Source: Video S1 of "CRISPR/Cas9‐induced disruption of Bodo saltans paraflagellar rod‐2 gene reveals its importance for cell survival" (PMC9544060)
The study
The authors develop gene-editing methods for Bodo saltans, a free-living protist with two flagella that is related to trypanosomes. Their target is BsPFR2, the gene for paraflagellar rod protein 2, a flagellar protein. They try to disrupt or replace it with plasmid constructs and with CRISPR/Cas9.

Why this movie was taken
It belongs to the plasmid-based experiments, without Cas9. Cells were electroporated with the eGFP-NEO construct, which carries eGFP and a neomycin-resistance gene between flanking sequences meant to replace BsPFR2 by homologous recombination. Cells were collected two days later and imaged live in culture medium. Green is eGFP made from the construct; grey appears to be a transmitted-light image of all cells in the field. Not every cell takes up or expresses the construct, and the genotype of the individual cells filmed is not given. Single panel, 21 frames; the frame interval is not stated. Scale bar 15 µm.

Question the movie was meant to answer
What do cells expressing eGFP from this construct look like, and how do they behave compared with other cells in the field?

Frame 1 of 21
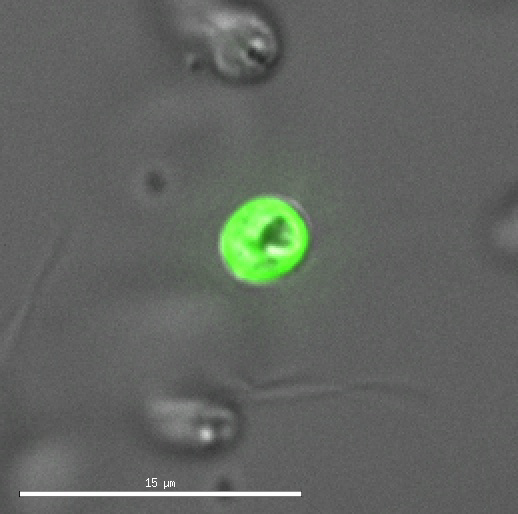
Bodo saltans is a bacteria-eating kinetoplastid with two flagella. From other work, the shorter anterior one beats to move water and draw prey toward the mouth region, while the longer posterior one trails and can anchor the cell. In kinetoplastids a paraflagellar rod, a protein lattice built largely from PFR1 and PFR2, runs beside the axoneme and shapes the beat; trypanosomes lacking PFR2 swim poorly. The construct is designed to put eGFP and neomycin resistance in place of BsPFR2, but eGFP alone cannot tell integration from expression off an unintegrated plasmid, or show that every PFR2 copy is lost.

One cell is making abundant eGFP, which fills its cytoplasm as expected for a soluble protein, while its neighbours show no detectable signal. The dark internal patches exclude eGFP and are probably vacuoles or other organelles; the nucleus is less likely, since free eGFP usually enters it. This cell is rounded, about 5 µm across, whereas the neighbours look more elongated, and a long flagellum seems to extend from near one of them. A thin pale arc along the expressing cell's edge could be a flagellum pressed against it. Rounding might reflect stress from electroporation, lost flagellar function or simply an end-on view; one frame cannot show whether the cell moves.

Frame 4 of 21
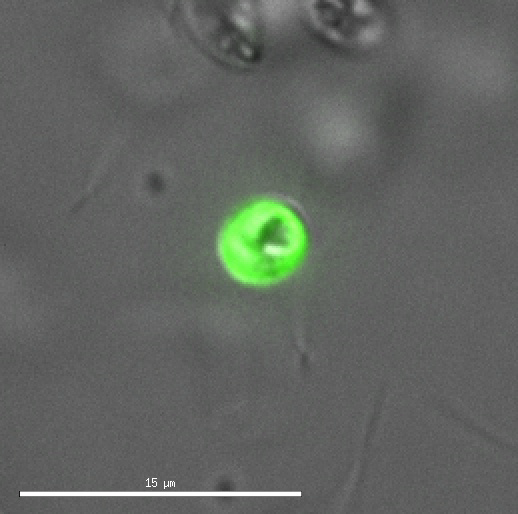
The non-expressing neighbours are moving vigorously, and several seem to swing on held flagellar tips, while the eGFP-expressing cell stays within about 0.15 µm of its place. The elongated cell below it has gone by the next frame, and the upper neighbour stays nearby but turns. Yet the far ends of three flagella, two beyond the expressing cell and one near the small dark particle, remain within about 1 µm through frames 1–4 although their shafts change direction. The one near the particle goes from pointing down to pointing up. Bodies pivoting on anchored posterior flagella, as Bodo is thought to do when feeding, would look like this.

The expressing cell keeps its round shape, its eGFP-poor compartment and the pale arc at its margin. In the current frame its eGFP blurs on one side, which could be a small tilt or wobble, or a focus change.

One flagellum with a held end first lay beside the lower neighbour, then appeared as a short kinked piece, and now points up toward the expressing cell. It probably belongs to a tethered neighbour, but could be the expressing cell's own; no attachment is visible. Immobility fits a motility defect from PFR2 loss, but equally electroporation damage or adhesion.

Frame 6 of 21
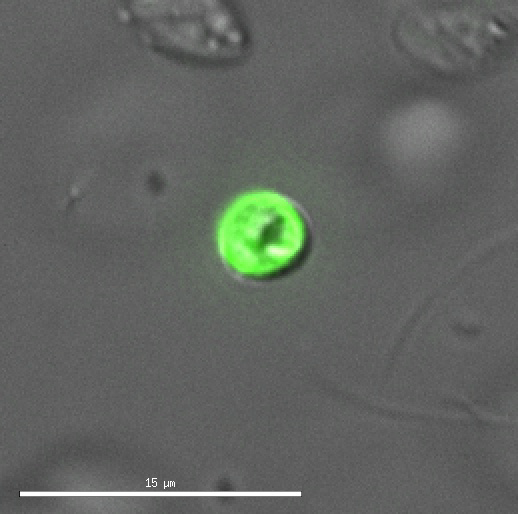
Neighbouring Bodo cells swing on anchored flagella, while the eGFP-expressing cell only rocks in place. Near the small dark particle beside it, one flagellum's tip stays within about a micrometre of the same spot while its shaft leans one way, then the other, then largely leaves focus. The flagellum that showed as a kinked piece below the expressing cell does the same: its end holds while its shaft swings to the lower left and then to the lower right. Two more ends farther right also hold. Such tethers would let the anterior flagellum's beat pull a body around without losing its place on the surface, and the shaft swinging away makes it unlikely that this flagellum belongs to the expressing cell.

The expressing cell's eGFP moves about 0.5 µm toward the particle while its transmitted-light outline hardly moves, so the cell probably shifted between the two exposures. The apparent change in its internal pockets comes mostly from that mismatch, because the eGFP-poor compartment itself stays about 1.5 µm across. The movement could be the cell's own or imposed by neighbours' currents.

The pale arc I suggested was a flagellum now looks more like cell-edge shading, with a dark crescent beside it.

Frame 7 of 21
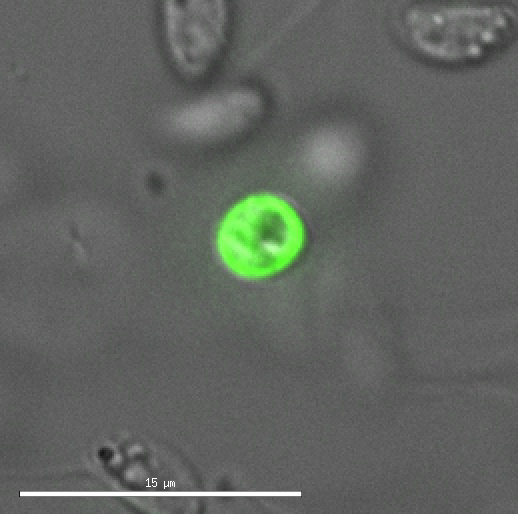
The non-expressing Bodo cells keep repositioning by cell lengths, while the eGFP-expressing cell holds its place. Near the dark particle, the tethered flagellum's end is still within about 0.7 µm of where it was, but its shaft now points down instead of up. The anchor has therefore held while the body swept to the other side. Two neighbours now lie close to the expressing cell but out of focus, so they are probably at another depth, and a granular cell, perhaps packed with food vacuoles, has come into view below. The cell at the upper right stays put and sharpens, so not every neighbour travels in every interval.

The expressing cell's eGFP now roughly matches its transmitted-light outline, which supports movement between exposures in the previous frame. Its eGFP-poor compartment looks rounder, about 1.5 µm across, but this is not filling: the eGFP signal already outlined a rounded compartment of nearly this size, and the transmitted-light shading laid over it is now weaker. A roughly constant size is what a stable vacuole or other organelle would show, and gives no sign of a contractile vacuole's cycle.

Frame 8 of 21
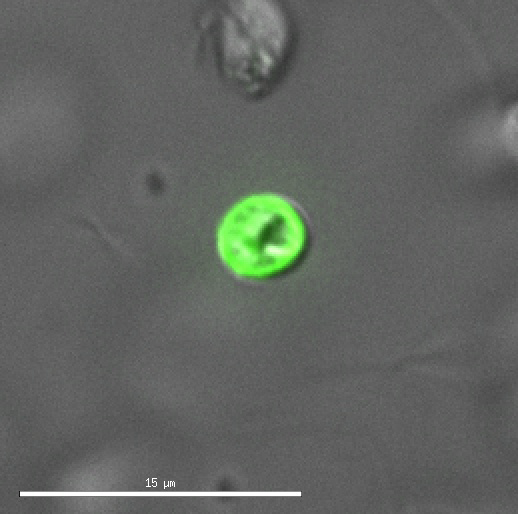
The non-expressing Bodo cells keep moving, while the eGFP-expressing cell stays put. Both blurred neighbours and the two granular cells have left their positions within one interval, and the dark particles have not moved, so this is the cells' own movement rather than drift of the whole field. Near one particle, the tethered flagellum still ends within about half a micrometre of its earlier end, with its shaft swung further toward the expressing cell's side. The cell at the top, if it is the same one, has shifted about 3 µm, and fine lines along its flank are probably a beating flagellum. Other thin flagella cross the field, but none visibly joins the expressing cell.

In that cell the main compartment appears angular again and small dark pockets stand out, but these details are in the transmitted-light image, which has regained contrast. The eGFP itself still shows a rounded compartment of about 1.6 µm in the same position, so nothing has visibly emptied. Pale rims on opposite sides of the cell support edge shading over a pressed flagellum.

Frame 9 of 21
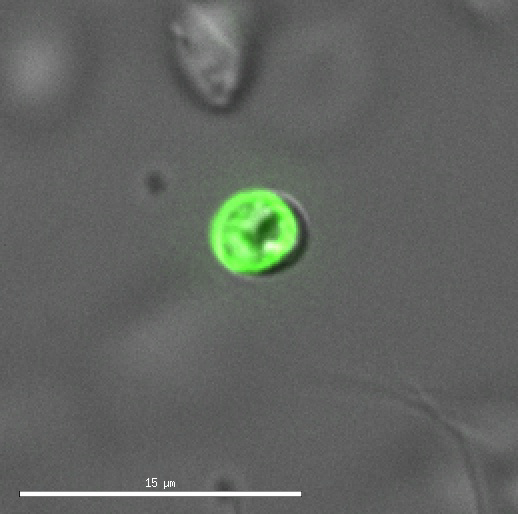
The eGFP-expressing cell rocks again, while its non-expressing neighbours keep changing position. Its eGFP shifts about 0.5 µm toward the nearby dark particle, while its transmitted-light outline moves only about half as far. As in the earlier rock, the cell probably moved between the two exposures. The particle stays put, so stage drift is unlikely. The cell may be loosely stuck and nudged by its neighbours' currents, or moved by a weakly beating flagellum I cannot see.

The eGFP-poor compartment travels with the cell and keeps its size and place within it, so this interval shows no sign of a contractile vacuole filling or emptying.

The cell at the top, if the same one, has shifted about 2 µm and now looks tapered and less granular, probably because it turned or changed depth. Long flagella curve toward a blurred cell at the lower right. One starts from about the place where a flagellar end has been held since the first frames, so that neighbour is probably tethered there. None visibly reaches the expressing cell.

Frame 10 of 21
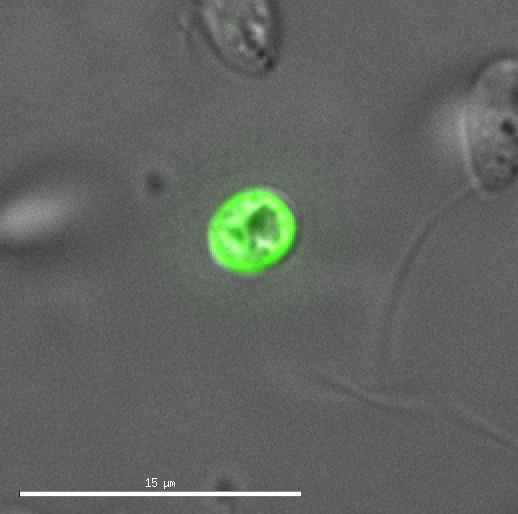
A non-expressing Bodo cell now shows what the eGFP-expressing cell has not: a long flagellum joined to its body. This neighbour, about 7 µm long, has come into focus at the right, and a smoothly curved flagellum at least 10 µm long leaves its lower end, probably the posterior one. It runs to a place where a flagellar end was held in several earlier frames, so this cell is probably tethered there. Nearby, the end of another flagellum stays almost where it was while its shaft swings to a new angle, as pivoting on an anchored tip predicts. The top cell has shifted about 2 µm again, with fine flagellum-like lines beside it.

The expressing cell's transmitted-light outline has moved about 0.6 µm and now nearly matches its eGFP, which barely moved, so the body kept its new position rather than rocking back. Its transmitted-light texture has also changed, with a clearer small pocket beside the compartment, which fits a slight tilt into a second resting pose. The eGFP-poor compartment has not grown, so refilling of a contractile vacuole is not supported. No flagellum is visible on this cell, though one could be out of focus.

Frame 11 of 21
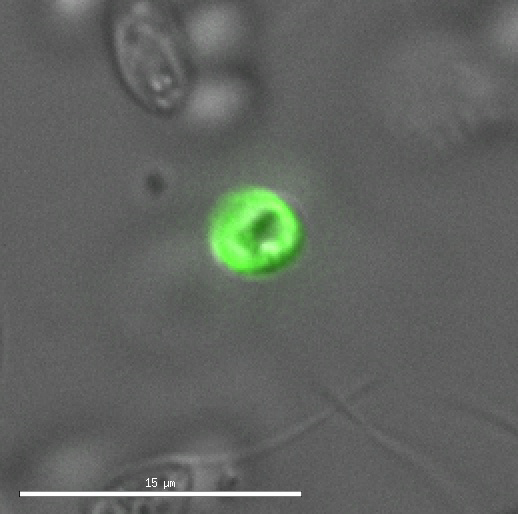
A non-expressing Bodo cell has apparently swung right across the field on its tether, while the eGFP-expressing cell only tilts or rocks. At the lower left, a pale line follows this neighbour's flank and continues about 9 µm past its end, as expected for the recurrent posterior flagellum, which in *Bodo* emerges near the front and trails back along the body. Its tip lies within about half a micrometre of where the flagellum of the cell at the right ended one frame earlier, and that cell has gone. They are probably one cell, carried more than 20 µm round a held tip. Its flagellum crosses another whose near end has barely moved while its shaft has swung to a steeper angle, a second pivot. The faint striped blur at the right is probably a cell or flagellum moving during exposure.

In the expressing cell, eGFP shifts about 0.2 µm away from the fixed particle and one margin blurs. The small pocket loses its outline and the compartment's edge softens at the same time. Rolling or tilting, or movement during the exposure, explains this better than contractile-vacuole emptying. It still shows no flagellum.

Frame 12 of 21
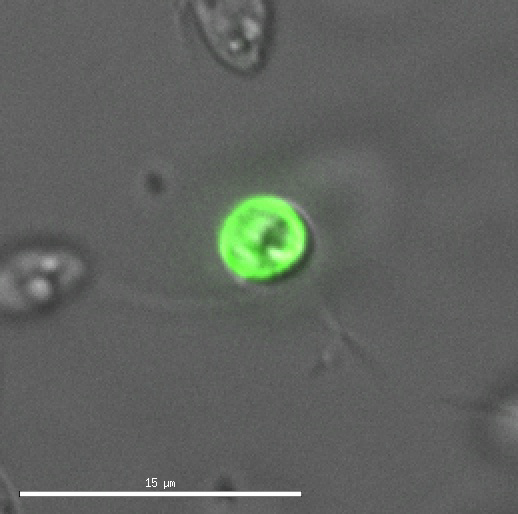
The tethered non-expressing cells have swung again on held flagellar tips, while the eGFP-expressing cell shifts about 0.4 µm away from the fixed particle. Both flagellar ends that crossed in the last frame are still within about 0.6 µm of their places, but their shafts now rise toward the expressing cell instead of running to the lower left and lower right. The flagellated lower-left neighbour has gone, as expected if its body was carried round. A granular cell has entered at the left with a faint flagellum passing below the expressing cell, and the top cell, if the same one, has moved nearly 5 µm.

One of the rising shafts leaves focus about 2 µm short of the expressing cell. Because its far end sits where a neighbour's flagellum was held for the last two frames, it most likely belongs to that neighbour rather than to the expressing cell.

The expressing cell's margin is sharp again, so the earlier blur was probably tilting or motion during exposure. Its transmitted-light texture is back to that of the first frames, while the eGFP-poor compartment keeps its position, so the body seems to have tipped back rather than changed internally.

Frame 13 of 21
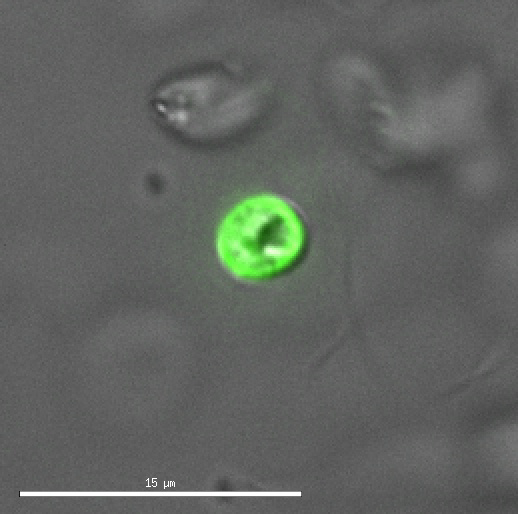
The non-expressing Bodo cells move through the space around the eGFP-expressing cell, which shifts only about 0.1–0.3 µm. The granular cell at the left has gone, and a tapered cell with bright granules at its narrow end, perhaps food vacuoles or other dense inclusions, lies about 3 µm away. Beyond it, blurred bodies with streaked edges are probably cells moving during the exposure. That the expressing cell barely responds to this traffic favours attachment to the surface, though currents could still rock it.

Its main compartment looks darker and more continuous, but the eGFP-poor area has the same diameter as in the last frame, about 1.6 µm. The change is in transmitted-light contrast, so a vacuole enlarging is not supported.

Below the cell, the two flagellar ends are still held. The shaft of one now bends upward past the expressing cell, about 2 µm from its margin and without joining it, so it is better explained as a neighbour's tether than as the expressing cell's own flagellum.

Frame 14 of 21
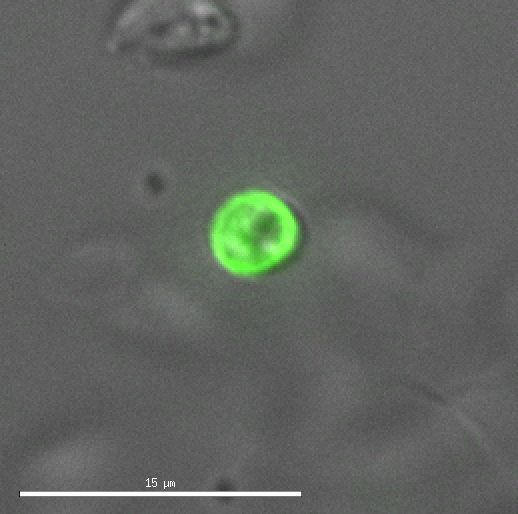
The eGFP-expressing cell makes another small rock, about 0.4 µm toward the fixed particle, while the surrounding Bodo cells move on. This time its transmitted-light outline travels nearly as far as its eGFP, so the body itself moved. The internal detail looks softer and the compartment rounder, but its eGFP-poor area is unchanged at about 1.6 µm; the transmitted-light image of this cell has simply lost contrast, perhaps because it tilted or rose slightly, since the particle stays in similar focus. Nothing suggests that the compartment has filled or emptied.

The tapered neighbour has left its place. A granular cell now lies about 4 µm farther away, but its granules sit at the broad end, so it has either turned or is a different individual. Blurred bodies, probably swimmers at another depth, pass near the expressing cell without carrying it off. The faint flagellum that bent past it has gone, while a flagellum at the lower right now starts near one of the held ends and points away from the expressing cell, as a swinging tether would.

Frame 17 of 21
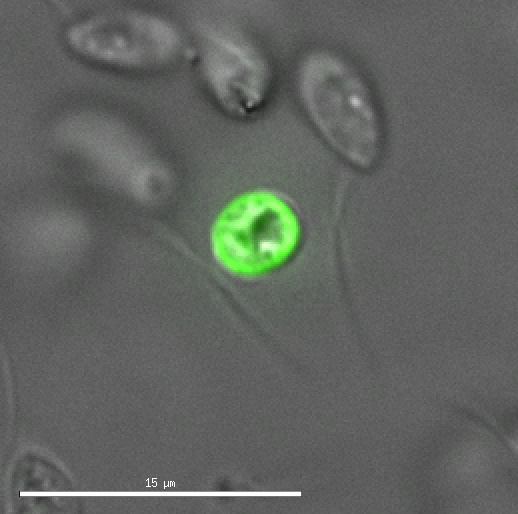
Several non-expressing Bodo cells have gathered around the eGFP-expressing cell, two of them apparently on long tethers. The neighbour at its upper right, about 7 µm long, trails a flagellum of roughly 10 µm from its lower end, probably the posterior one. A second flagellum, similarly long, extends from the direction of the blurred cell overlying the particle and runs past the expressing cell's margin. Both end within about a micrometre of the two places where flagellar ends have been held in earlier frames, so these are probably the same tethered neighbours, swung round to this side. That makes it unlikely that the second flagellum is the expressing cell's own.

Since the last note the expressing cell rocked about 0.5 µm away from the fixed particle, about 0.6 µm back toward it, and then partly away again. Its transmitted-light texture has returned to the second pose seen earlier, with an angular compartment and sharper pockets, while the eGFP-poor area keeps its size and side. The cell thus seems to tip between two resting positions about one attachment. Its intact outline and retained eGFP argue against gross membrane rupture, but leave its immobility unexplained.

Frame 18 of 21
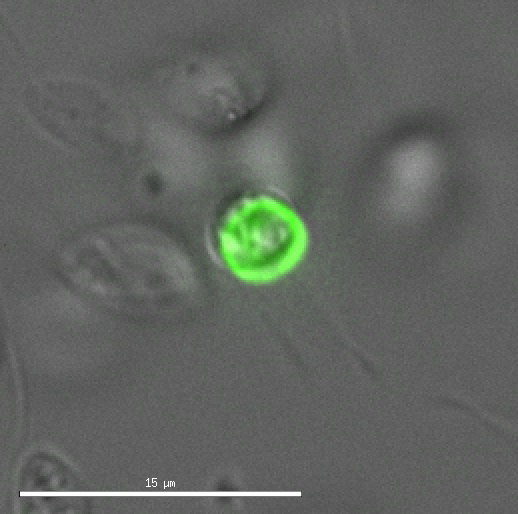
Two of the non-expressing Bodo cells swing on tethered flagella. The two flagellar tips beyond the eGFP-expressing cell lie within about 0.5 µm of where those long flagella ended, while the one on the right has swung its shaft from nearly upright to a clear slant. The 7 µm cell that trailed it has left the upper right, as expected if a body pivots around an anchored posterior tip. Only the distal stretches are in focus, so neither can be joined to a body, and both now lean roughly toward the expressing cell or the neighbour newly beside it. A third end, farther right, also holds its place.

The expressing cell makes its largest rock so far. Its transmitted-light body has moved about 0.5 µm toward the particle, which is uncovered and unmoved, yet its eGFP lies about 0.5 µm farther away than before. The cell must have swung roughly 1 µm between the two exposures, as neighbours passed close by. The pale centre that replaces the dark compartment comes from this mismatch, with transmitted-light detail laid over the wrong part of the cell; the eGFP-poor compartment itself is still there, about 1.5 µm across and on the same side.

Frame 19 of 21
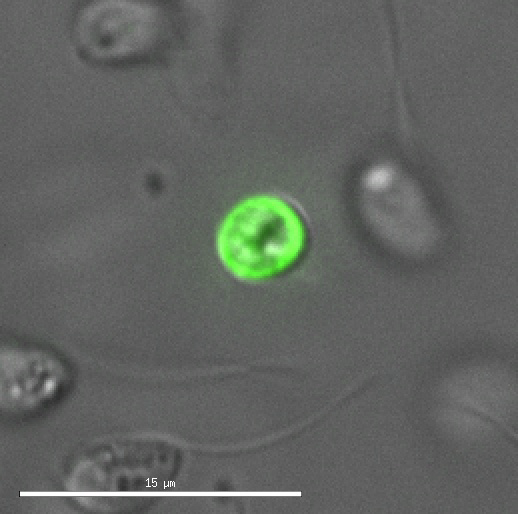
Two non-expressing Bodo cells now give especially clear evidence of tethering. The flagellar tips seen beyond the eGFP-expressing cell have stayed within about 0.5 µm of their places, but their shafts have swung right round toward the lower left. One runs about 12 µm to a granular cell and continues along its flank, as expected for a recurrent posterior flagellum. The other leads toward a second granular cell, fading just before its body. Both bodies have probably swept round on anchored tips, and the gentle curves suggest tethers that are not pulled taut. This is strong evidence that neither flagellum belongs to the expressing cell.

A flagellum also rises from near the upper end of the neighbour at the right.

The expressing cell's transmitted-light body has rocked back by nearly 1 µm and now matches its eGFP, which shifts only about 0.2 µm. With the two images aligned again, the compartment reappears dark, narrow and irregular; its eGFP-poor area has stayed the same throughout, so the cell swung out and back without a visible internal change. No flagellum is visible on it.

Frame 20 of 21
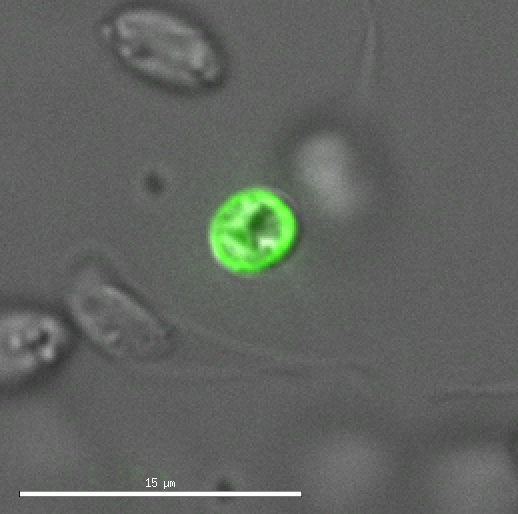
Tethering explains this interval well. The flagellar tip that led to the lower granular cell has stayed within about 0.5 µm, while its shaft has swung upward and now leads about 10 µm to a tapered body at the left. If this is the same cell, less granular because it has turned, it swept about 8 µm around a held tip. The second flagellum has barely shifted, and the granular cell it points toward has moved only about 2 µm. The neighbour beside the eGFP-expressing cell seems to have swung about 4 µm closer and left focus, with a flagellar stretch above shifting the same way.

The expressing cell moves about 0.5–0.6 µm toward the fixed particle, its transmitted-light rim travelling with its eGFP. Passing flow is a likely cause, though active movement remains possible. It returns to the same tilted pose it has taken before, which brings the wedge-shaped pocket back into view beside the compartment. The eGFP-poor area has hardly changed in size, so the reappearing pocket speaks for tilt rather than for a vacuole filling. It still shows no flagellum.

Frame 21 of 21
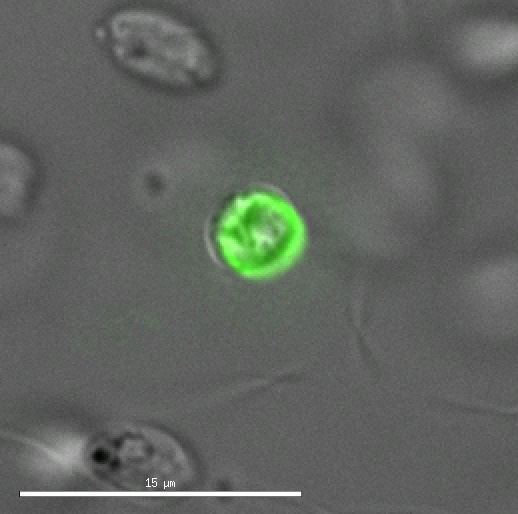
Tethered non-expressing Bodo cells keep swinging while the eGFP-expressing cell only rocks. The flagellar tip that led to the tapered body stays within about 0.5 µm, but its shaft now rises toward blurred bodies to the right of the expressing cell. The second tip has also held nearly still, and at the lower right a third flagellum tilts about its near end. All three ends lie about where flagellar ends were held in the first frames, so these are long-lasting anchors, although their bodies cannot be traced here. The top cell has barely moved, so stillness over one interval is not peculiar to the expressing cell.

Its transmitted-light body has moved about 0.4 µm toward the fixed particle, while its eGFP lies about 0.5 µm farther away, so the cell again swung nearly 1 µm between exposures. The pale centre inside the compartment returns, as in frame 18, for the same reason: the two images are misaligned, and the eGFP-poor compartment is still present.

Across the frames described, this rounded cell never swims off or shows an assignable flagellum. That is compatible with BsPFR2 loss, but adhesion or electroporation damage could explain it equally.

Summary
*Bodo saltans* moves and feeds with two flagella. From other work, the anterior one drives water and prey toward the mouth region, while the posterior one trails or anchors the cell. One cell makes abundant eGFP two days after electroporation, so it carries the construct in some form, though integration cannot be inferred. eGFP fills its cytoplasm around one compartment of about 1.5 µm that stays dim throughout. With no stated interval, timing is by frame number.

From frame 1 to 21 this rounded, roughly 5 µm cell stays put but rocks back and forth along one axis. Most steps are about 0.6 µm or less; in frames 18 and 21 it swings about 1 µm between the transmitted-light and eGFP exposures. Passing flow probably contributes, but weak activity of its own is possible. Non-expressing neighbours, mostly elongated, turn, leave and arrive. Much of this is tethered swinging: three flagellar ends beyond the expressing cell reappear within about a micrometre of the same places from the first frames to the last, and a fourth, near the dark particle, in frames 1–8, while their shafts swing widely. Bodies pivoting on anchored posterior flagella explain this best. Some apparent departures and arrivals are probably the same tethered cells swinging to the other side (frames 10–11).

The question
The movie answers this partly. It shows clearly that one eGFP-expressing cell is rounded, brightly filled with eGFP and confined to its place, while elongated neighbours pivot or swim with visible flagella (frames 10, 11 and 17–21). No flagellum can be assigned to the expressing cell, though one could be out of focus. Flagella that pointed toward it (frames 4, 12 and 17) end at places that also tether neighbours.

The cause is not shown. BsPFR2 disruption, electroporation injury, drug or expression stress and adhesion all remain possible. In trypanosomes and *Leishmania*, PFR2 loss weakens the flagellar beat and forward swimming while bending waves still travel along the flagellum (PMC2813431), so rounding with no visible flagellum is not a specific sign of it. One cell of unknown genotype cannot represent all expressing cells, and neighbours that may never have taken up DNA are not matched controls.

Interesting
1. The expressing cell tips between two recurring poses, one in frames 1–9, 12–13 and 19, the other in frames 10, 16–17 and 20, and keeps its compartment on the same side. It is probably attached at one site and hinged there, not freely rolling (moderate confidence). Gentle flow or optical-trap pulling, with z-stacks, would test this, and comparing its rocking with passing neighbours would separate flow from its own beating.

2. The eGFP-poor compartment keeps nearly the same size, so its apparent rounding and narrowing came mainly from overlaid transmitted-light shading. The movie gives no evidence of a contractile-vacuole cycle (fairly confident). A stable vacuole or another organelle is likelier; DNA and vacuole markers would identify it.

3. Neighbours' flagellar ends hold through most of the movie while their shafts swing to nearly every side, suggesting a durable adhesive tip that allows pivoting (confident of tethering, unsure of mechanism). Surface-focused imaging on different coatings would test adhesion. Comparing tethering in genotyped BsPFR2 mutants and eGFP controls without targeting sequences, with tubulin and PFR staining and a viability dye, would separate flagellar loss, rod loss and injury.

